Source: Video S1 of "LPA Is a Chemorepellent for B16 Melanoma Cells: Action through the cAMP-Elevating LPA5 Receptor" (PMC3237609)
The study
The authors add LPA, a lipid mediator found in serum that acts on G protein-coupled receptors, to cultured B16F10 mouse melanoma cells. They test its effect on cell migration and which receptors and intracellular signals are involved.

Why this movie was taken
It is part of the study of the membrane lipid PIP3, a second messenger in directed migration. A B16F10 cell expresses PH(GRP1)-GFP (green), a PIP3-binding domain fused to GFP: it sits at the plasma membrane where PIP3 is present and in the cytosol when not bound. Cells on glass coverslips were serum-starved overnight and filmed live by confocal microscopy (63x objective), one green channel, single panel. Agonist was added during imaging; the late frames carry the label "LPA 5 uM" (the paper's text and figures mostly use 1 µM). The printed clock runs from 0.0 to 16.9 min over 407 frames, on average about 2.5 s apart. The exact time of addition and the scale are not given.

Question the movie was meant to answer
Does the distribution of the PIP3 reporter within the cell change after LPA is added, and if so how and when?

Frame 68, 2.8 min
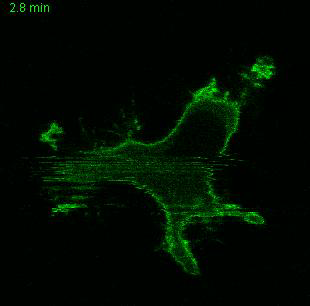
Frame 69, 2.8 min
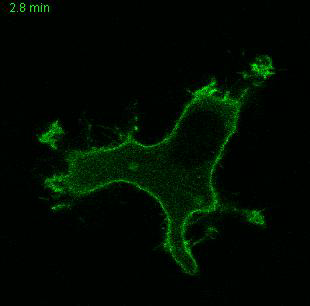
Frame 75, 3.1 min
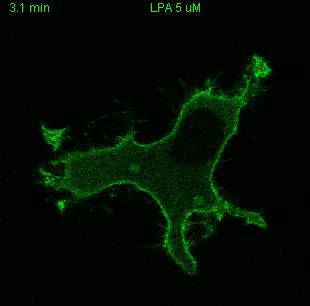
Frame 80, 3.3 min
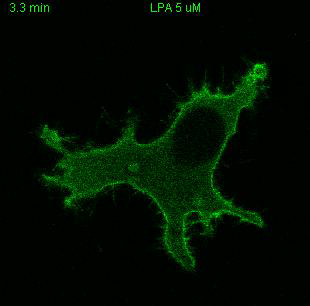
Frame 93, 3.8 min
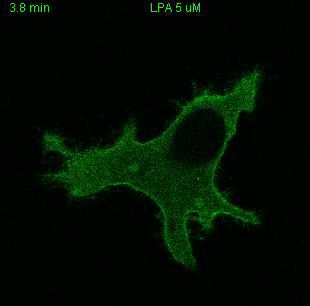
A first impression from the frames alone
LPA is followed within seconds by a fall, not a rise, in membrane PIP3 reporter. Seen: PH(GRP1)-GFP goes from a sharp rim to a mainly cytosolic pool. In the notes' measurements the rim falls from about 2.8 to 1.8 times the cytosol by 3.4 min, and there is no recovery by 16.9 min. Known: agonists of chemotactic G protein-coupled receptors often raise PIP3, so a global, lasting drop with no rise seen first is unexpected for a migration-related lipid. Inference: LPA receptors may quickly stop PI 3-kinase or activate a phosphatase. The speed would suit a short signalling chain. This is the movie's main event, and the paper probably reports it.

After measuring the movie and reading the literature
LPA quickly strips PIP3 reporter from cell membrane
In the one melanoma cell filmed, a fluorescent marker for the membrane signal PIP3 leaves the cell edge and fills the interior within about half a minute of LPA being added; the effect is real, but it is exactly what the source paper already reports and plots.

The observation holds in the one cell filmed (1 of 1; no vehicle movie or second cell exists, so cause cannot be tested from the movie alone). Before LPA, PH(GRP1)-GFP outlines the cell: along three smooth edges the rim is 2.43 times the neighbouring cytosol. One torn frame (68) may mark the addition; the label appears at frame 73. There is no brightness step across the torn frame. From frame 74 central cytosol rises smoothly from 26 to 46 grey levels, time constant 13.7 s, and 39 of 46 interior boxes gain more than 20%. The rim/cytosol ratio falls to 1.37, clearly in two of three edges and weakly in the third, whose rim brightness does not drop at all. Thus the ratio change is mostly cytosol filling. No rise comes first, but one smaller than about 25% would be missed.

Display gain is excluded: background is constant and the nucleus does not brighten. Lasting loss is less secure than fast loss. Neither of the two edges still scorable recovers, but the in-slice nucleus grows from 1770 to 2970 pixels and the footprint shrinks by a third, so shape or focal plane changes too.

The best explanation is net loss of membrane PIP3. The paper supplies controls: wortmannin gives the same translocation and alpha-MSH does not, and phospho-Akt dips, though only by 5-6% and transiently on one blot. Enzyme and receptor are untested; LPA5 knockdown was applied to migration and cAMP, not PIP3.

None of this is new. The source paper names LPA-induced PIP3 depletion in its abstract, gives it a Results section, plots it in Figure 4 and made this movie to show it. It also leaves open the first reader's question, PI3K inhibition or phosphatase activation. A repellent that lowers PIP3 is also reported for Dictyostelium AprA, whereas GPCR agonists including LPA usually raise PIP3 or Akt activity.

Small residues remain. In Figure 4D LPA plateaus before wortmannin, a hint of active breakdown that dose and drug entry confound. The movie's central cytosol lacks the partial decline of the plotted LPA trace, although region choice matters. The 12.5-minute still does not resemble the movie at that time. These are reader's notes, not discoveries. The finding is confirmed for this cell, reasonably interpreted and fully in the source paper.

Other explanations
(1) Addition/mechanical or vehicle effect, about 5%: for, torn frame about 14 s before onset and no vehicle movie; against, no step at frame 68-73 and alpha-MSH addition gives no rise in Fig. 4D. (2) Focus or shape change, about 5% for the fast fall, likely contributing to late values: for, in-slice footprint shrinks, nuclear profile grows, total light rises 16%, right rim does not dim; against, smooth relaxation, bright bodies stay visible, nucleus does not brighten. (3) Probe displaced by inositol phosphates or a general PIP2/charge change without PIP3 loss, about 5%: for, LPA receptors can couple to PLC and pAkt barely falls; against, pAkt does dip. (4) Bleaching or gain: excluded by sign, nucleus and background.

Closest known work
PMC3237609 (opened; source): same finding, same movie, with controls; nothing essential is left as new. PMC11317092 (opened): Dictyostelium chemorepellent AprA lowers PIP3 and needs PTEN and CnrN; same idea, different organism and ligand. PMC3767810 (opened): PKD1 limits GPCR-driven PIP3 in IEC-18 cells (Akt-PH-GFP for angiotensin II; Akt readout also for LPA), but the net GPCR effect is a rise. PMC9935898 (opened): GPCR-induced PIP3 rises then attenuates within minutes; contrast case. PMC4783947 (opened): review, LPA generally activates AKT; LPA5 reduces motility. PMC10399982 (search abstract only): AprA chemorepulsion requires a PIP kinase.

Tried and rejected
First rim masks and fixed regions were misplaced or mixed ruffles with smooth edge; replaced by scan lines over three edges. Gain, bleaching, duplicated frames and saturation rejected. A step at the torn frame was looked for and not found. An initial PIP3 rise was looked for and not found, with a detection limit of about 25%. Probe conservation failed in the slice (total +16%), plausibly probe from membranes outside the slice; not shown.

